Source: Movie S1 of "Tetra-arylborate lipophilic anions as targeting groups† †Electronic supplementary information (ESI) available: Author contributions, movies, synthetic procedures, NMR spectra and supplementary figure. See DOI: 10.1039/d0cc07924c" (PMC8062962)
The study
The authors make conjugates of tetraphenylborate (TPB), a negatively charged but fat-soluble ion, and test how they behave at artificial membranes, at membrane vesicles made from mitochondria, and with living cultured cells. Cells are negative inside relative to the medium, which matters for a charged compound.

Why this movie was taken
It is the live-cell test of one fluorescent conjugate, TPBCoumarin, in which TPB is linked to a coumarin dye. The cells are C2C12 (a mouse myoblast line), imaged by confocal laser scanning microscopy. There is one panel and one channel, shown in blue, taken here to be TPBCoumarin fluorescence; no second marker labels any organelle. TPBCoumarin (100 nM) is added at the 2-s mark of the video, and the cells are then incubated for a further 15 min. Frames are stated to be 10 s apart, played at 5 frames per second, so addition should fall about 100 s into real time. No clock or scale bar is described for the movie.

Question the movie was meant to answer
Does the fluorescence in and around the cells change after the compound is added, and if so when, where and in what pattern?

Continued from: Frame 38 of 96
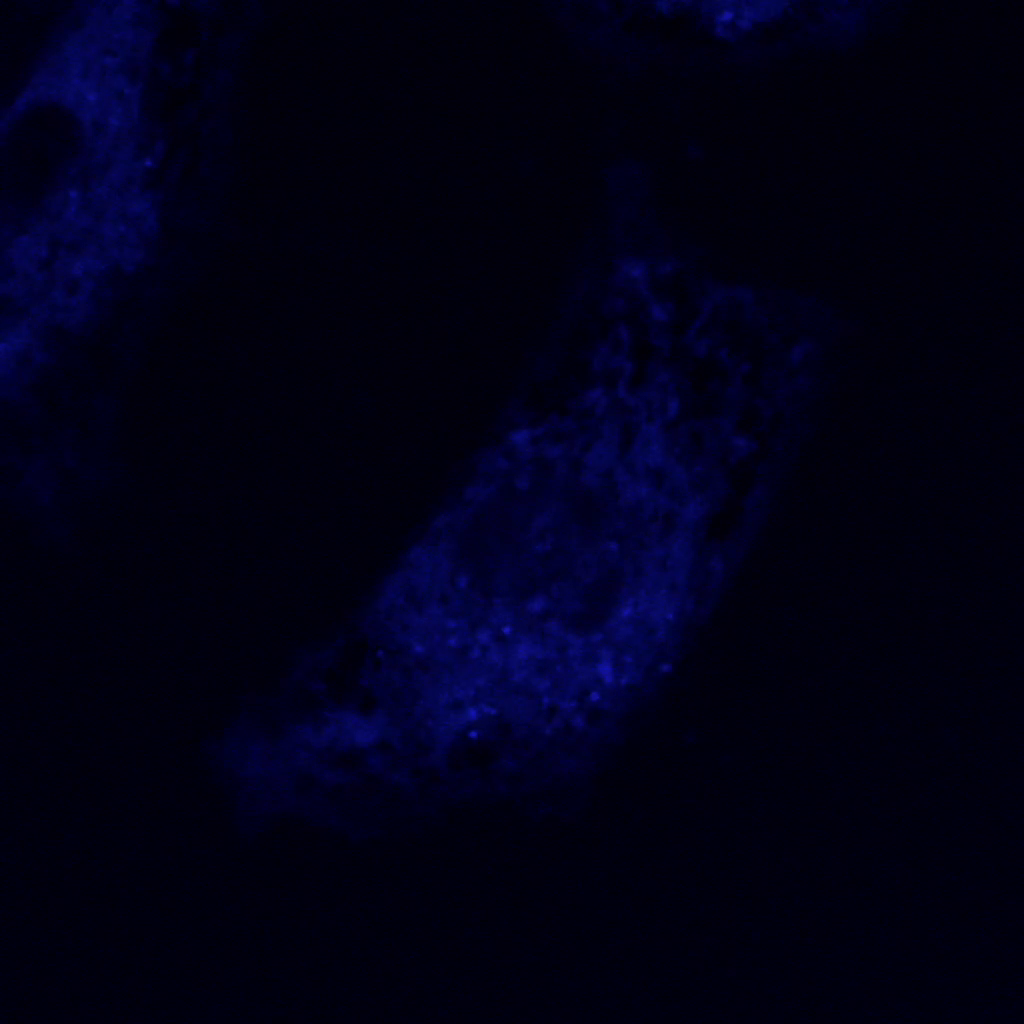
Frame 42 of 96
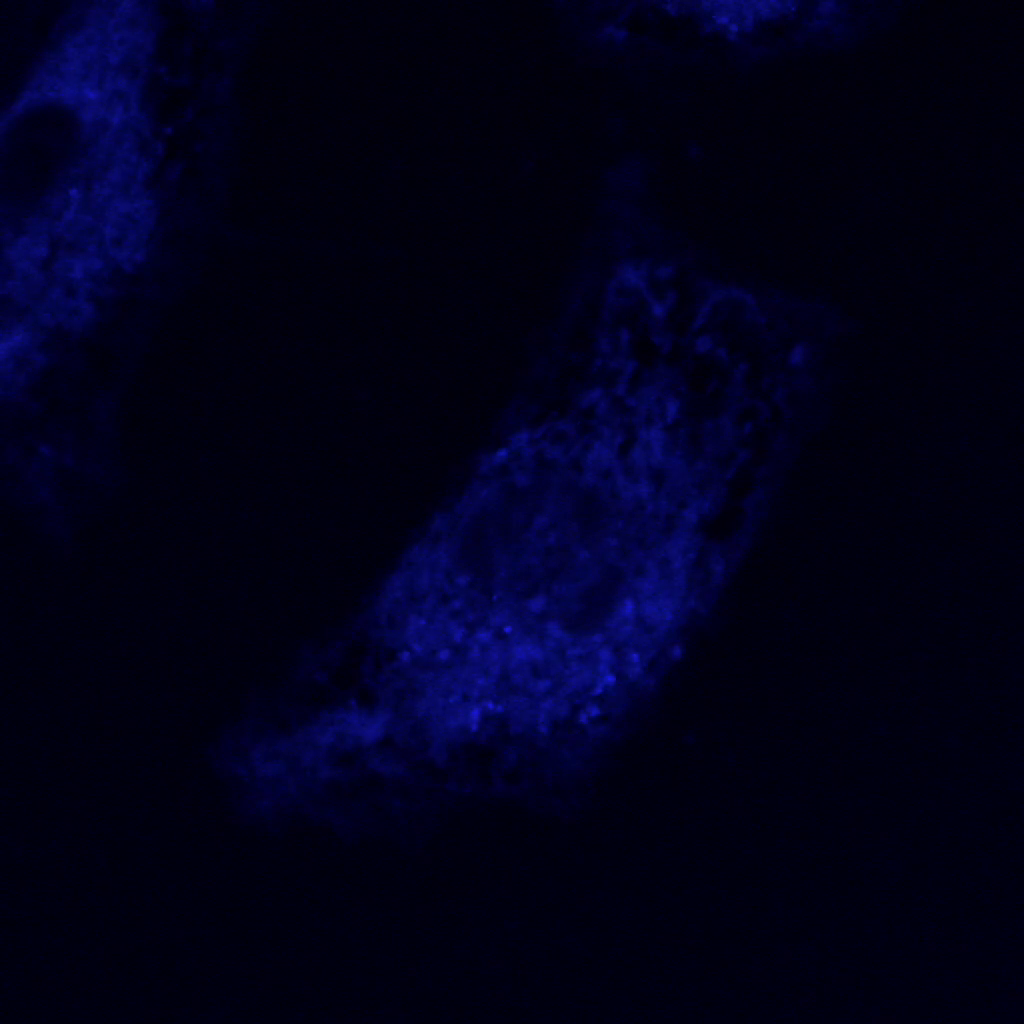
The C2C12 cells continue loading TPBCoumarin, about 5 min 10 s after the stated addition. Cytoplasm gains roughly a third in the central and edge cells over 40 s, a little less in the thin extension, while the haze outside rises only about a tenth, so the internal membranes do not yet look saturated. The gain is broad around the central nucleus, including the mottled cytoplasm between granules, which suggests that dye binds an extensive membrane system rather than only a few vesicles. The cell's thin lower margin, narrow process and flank brighten along with it, so loading reaches the whole cell. The edge cell's nucleus stays sharply dark.

The granules beside the central nucleus shift and regroup over short distances, with no clear stream from the cell edge. That fits jostling endosomes or lysosomes and still gives little support for endocytosis as the main route. In the central cell's broad extension, a thread now forms a clearer arch, consistent with a flexible mitochondrion or endoplasmic reticulum tubule. No continuous plasma-membrane rim appears.

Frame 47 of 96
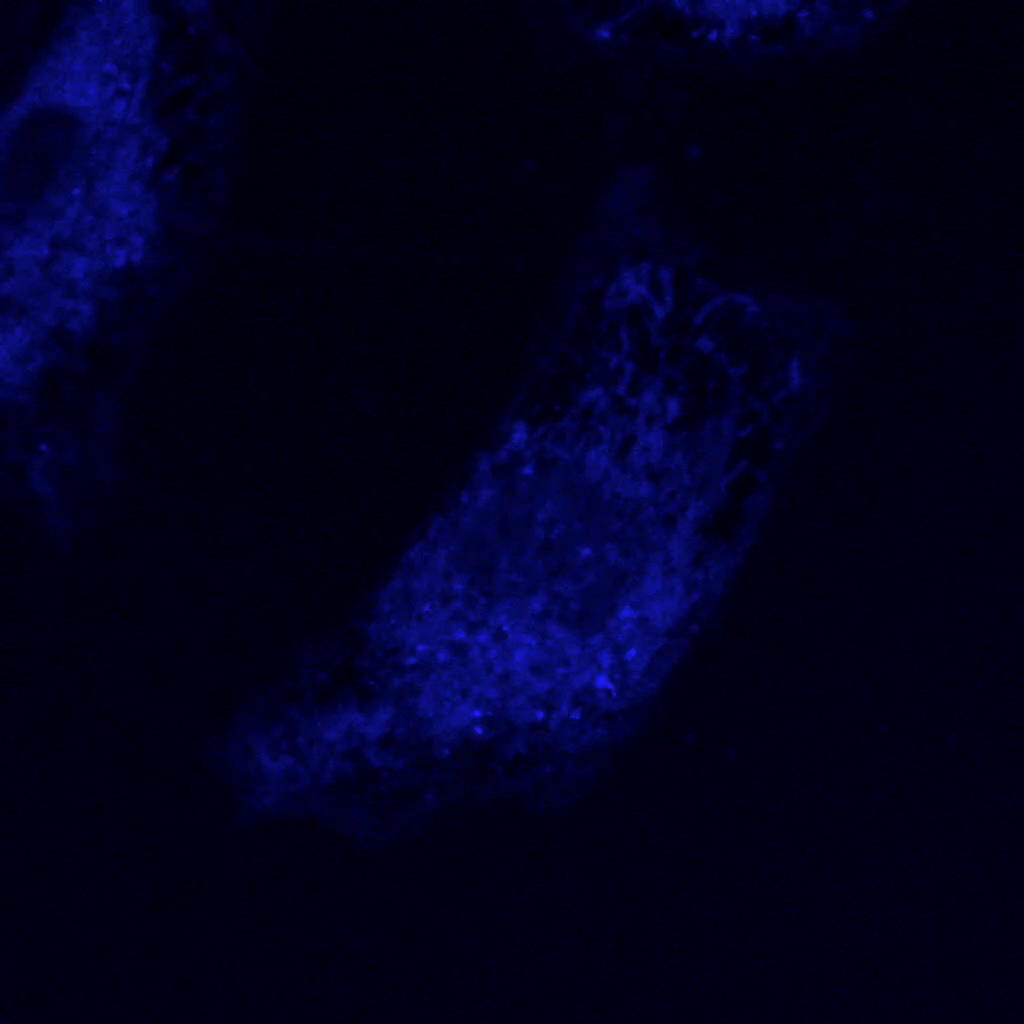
The C2C12 cells keep loading TPBCoumarin, about 6 min after the stated addition, and the central cell now gives better evidence that mitochondria are among the labelled membranes. In its thin extension the dye resolves separate rods and curved threads, roughly 2 to 6 µm long against the scale bar that appears briefly in this stretch, with visible ends and dark gaps between them. Endoplasmic reticulum would more likely show a joined network there, although it could still supply the diffuse perinuclear signal. If these are mitochondria, the negative matrix has not prevented labelling, probably because the dye sits in their membranes rather than dissolving in the matrix.

Granules near the nucleus brighten, and a small cluster gathers along the cell's flank and persists. These could be endosomes or lysosomes, so some endocytic uptake remains possible alongside the broader labelling. Both nuclei blur, threads sharpen and the haze outside rises by a quarter, so focus has slipped toward the cell base. That probably explains why the central perinuclear signal barely gains here while the edge cell still rises by about a quarter. The plasma membrane still forms no dominant rim.

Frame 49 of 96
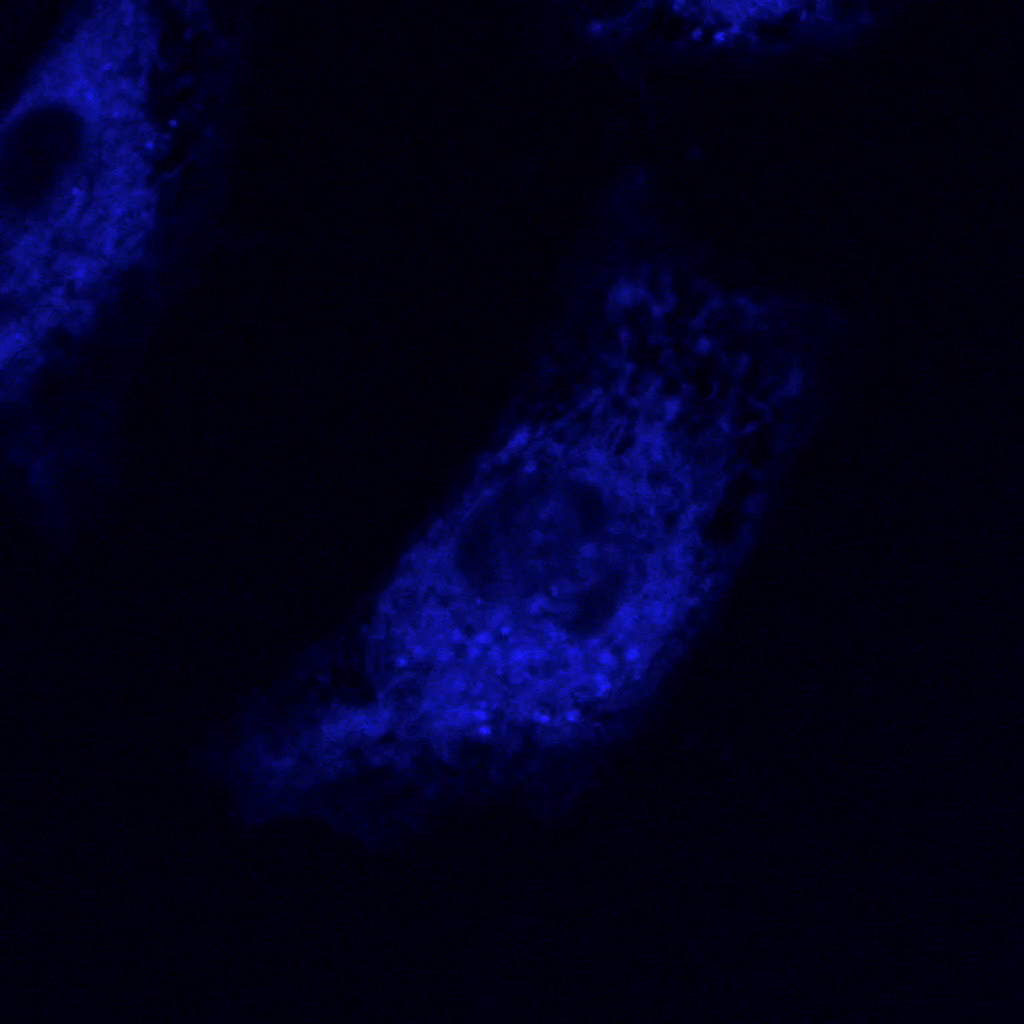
The C2C12 cells continue to load TPBCoumarin into their internal membranes about 6 min 20 s after the stated addition, but this interval does not show a burst of uptake. Perinuclear cytoplasm in the central cell brightens abruptly within 10 s, just as both nuclei sharpen, threads in the thin extension blur and the haze outside falls by a quarter. A focal shift back into the thicker cell body explains most of that step, revealing gain that the basal view had hidden. In the next 10 s, with focus nearly steady, all three cells gain a few per cent more.

The new section shows short strands packed beside the central nucleus, resembling the rods seen in the extension, so mitochondria may contribute to the dense perinuclear signal as well; endoplasmic reticulum probably fills some of the space between. The nuclear interior stays low, but the central nucleus has a faintly mottled middle between darker patches. Membranes above or below it, or folded into it, could cause this, as could weak nucleolar binding. Granules below the nucleus stay clustered and look rounder, probably through defocus rather than swelling. No plasma-membrane rim appears.

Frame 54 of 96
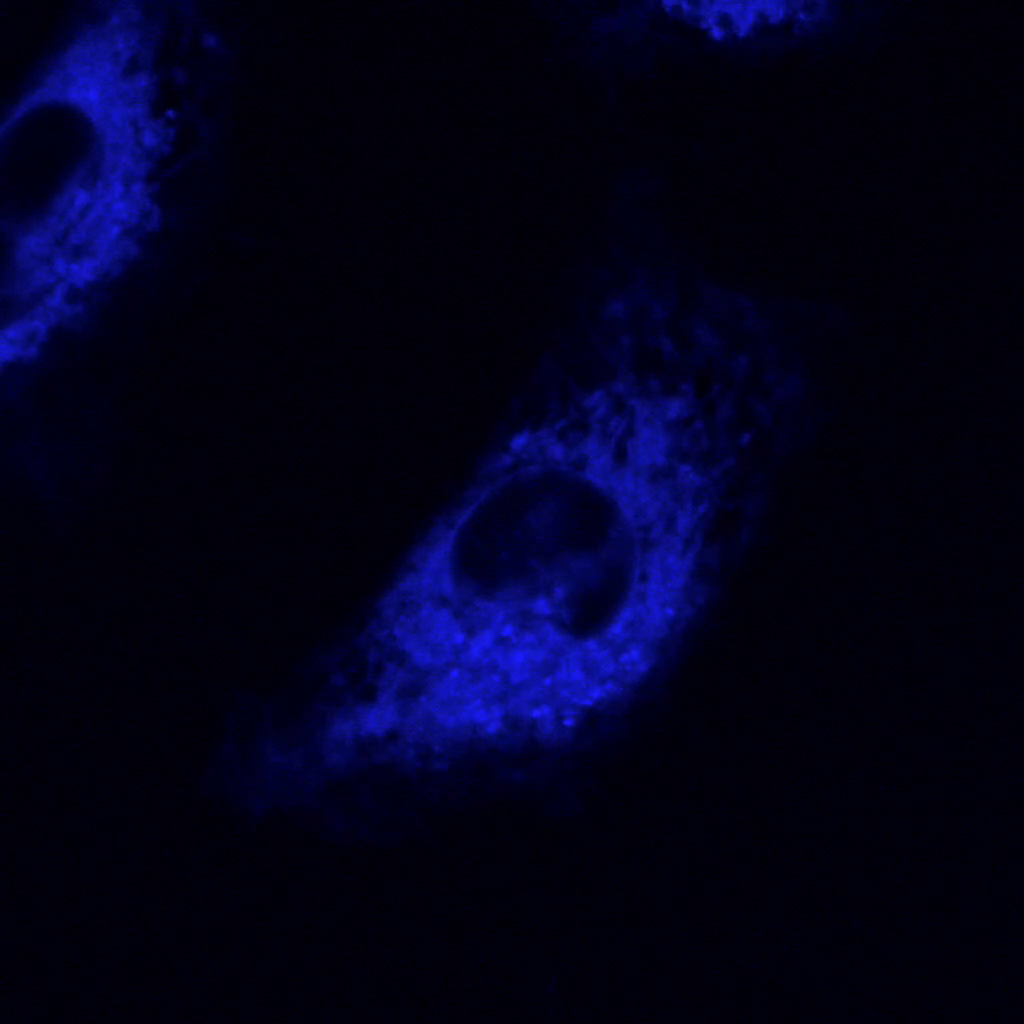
The C2C12 cells go on loading TPBCoumarin until about 7 min after the stated addition, and then the rise stops. Over the first 40 s the central cell's perinuclear cytoplasm and the edge cell each gain nearly a fifth, and the thin extension gains somewhat less. In the final 10 s the focal plane lifts to mid-nucleus: threads in the extension and the third cell's basal granules fade together, while perinuclear brightness stays nearly level.

This section shows that the nuclear envelope is probably one of the labelled membranes. A thin line traces the central cell's nucleus, clearest along the side facing the cell's flank. Since the envelope is continuous with the endoplasmic reticulum, this strengthens the case that reticulum carries some of the diffuse perinuclear dye alongside the probable mitochondria.

The nuclear interior is now much darker, so its earlier mottling came mainly from membranes above or below rather than nucleolar binding. A faint band remains, merging with granule-rich cytoplasm at one side, and probably marks an indentation or overlying cytoplasm. The plasma membrane still shows no comparable rim.

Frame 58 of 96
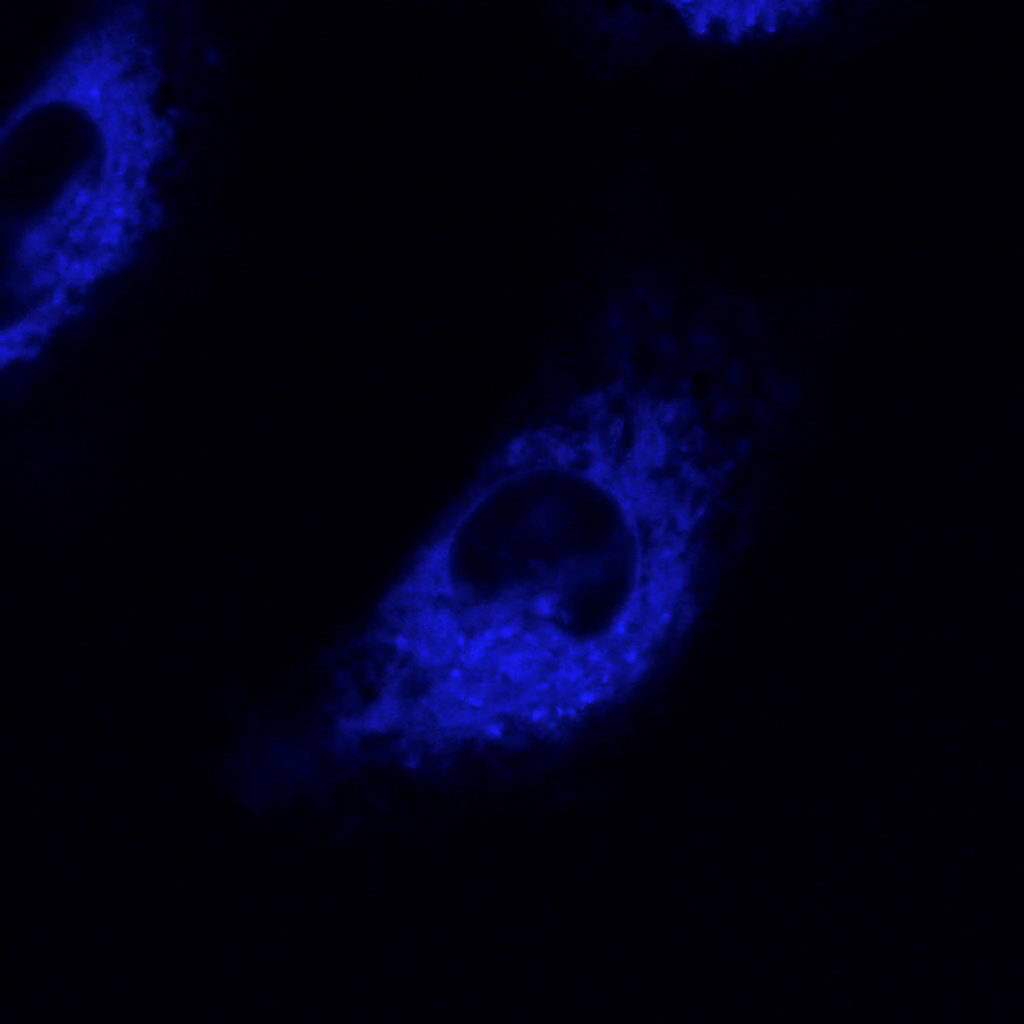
TPBCoumarin stays bound to the C2C12 cells' internal membranes about 7 min 50 s after the stated addition, with no clear further loading. Perinuclear cytoplasm holds roughly its earlier brightness, while the central cell's thin extension and margins gradually dim. The focal plane probably keeps moving up off these flat regions, so the dimming need not mean dye loss, and a small gain or plateau cannot be judged.

The higher section supports nuclear-envelope labelling: the thin line persists in every frame and now follows more of the central nucleus, while the interior stays low. The indentation also keeps its shape, with a bright spot inside it, so it is probably a real fold filled with cytoplasm. The cytoplasm beside it changes from granular to smoother, with curved strands. The Golgi and centrosome often occupy such a pocket, so Golgi membranes may join reticulum and mitochondria here, though no marker shows this. Granules along the nearby cell edge shift only slightly, giving no new sign of endocytic delivery.

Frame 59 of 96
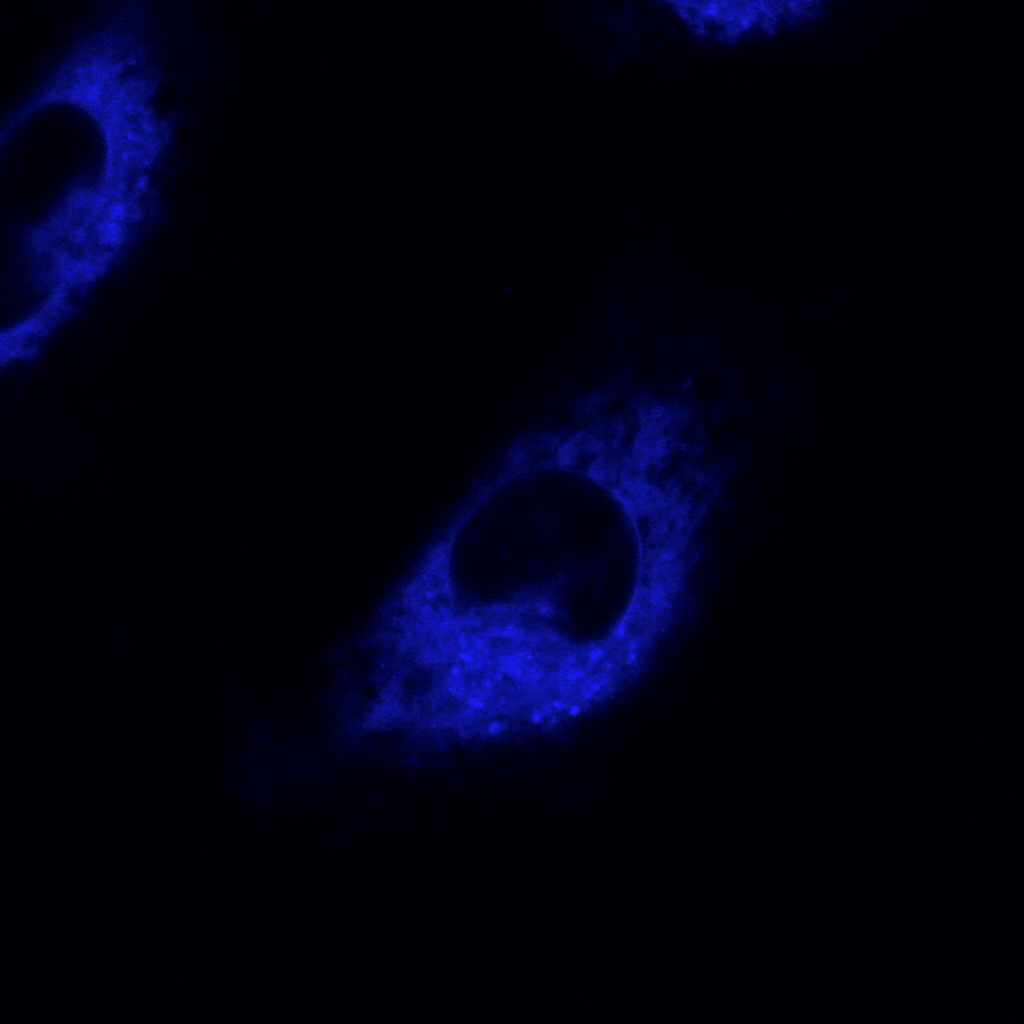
The C2C12 cells show no measurable new uptake of TPBCoumarin about 8 min after the stated addition. Within 10 s the central cell's thin extension fades, its threads blur and its nucleus clears, while the third cell's basal detail softens. One upward focal step explains all of these together better than dye loss.

The cleaner mid-nuclear section sharpens the distribution. The labelled envelope now follows most of the nuclear outline, and the interior falls close to the darkness of the medium, so the nucleoplasm and nucleoli hold little dye. The faint band across the nucleus has nearly gone, so it was probably cytoplasm beneath the nucleus; the shallow indentation remains, still filled with labelled cytoplasm.

Granules along the cell's flank now look round and crisp, so their roundness is probably real, as in endosomes or lysosomes, rather than the defocus I suggested earlier. The plasma membrane still shows no comparable rim.

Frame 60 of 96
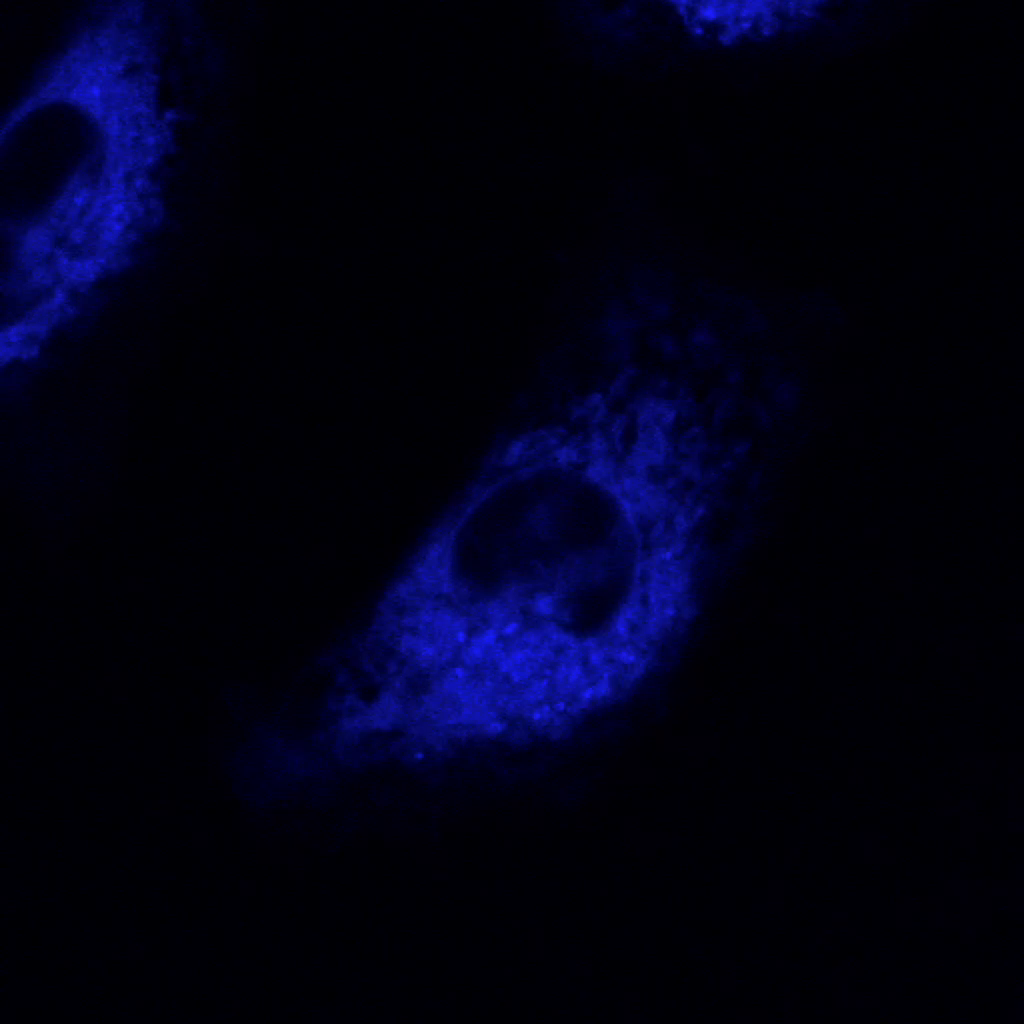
The C2C12 cells keep most of their TPBCoumarin, and the last dimming of the central cell's thin extension was not dye loss. About 8 min 10 s after the stated addition, the extension's labelled patches and threads return within 10 s, as the third cell's lower margin sharpens and both nuclear outlines soften. Dye is unlikely to rebind in flat regions of all three cells that quickly, so the focal plane has dropped back toward the cell base. The return is not complete, though: cytoplasm and extension are about a tenth dimmer than when this depth was in view 30 to 60 s earlier, and the haze outside is only about half as bright. Signal may therefore be starting to fall, through bleaching or dye leaving, while less dye remains outside to replace it.

The lower section shows short strands and small dark gaps above the central nucleus, where the cytoplasm had looked smoother, again suggesting mitochondria among other labelled membranes. The nucleus regains a faint band and mottling, supporting dye in cytoplasm beneath it rather than in nucleoplasm. The round flank granules give way to smaller spots, probably because different endosomes or lysosomes are in focus. No plasma-membrane rim appears at this level either.

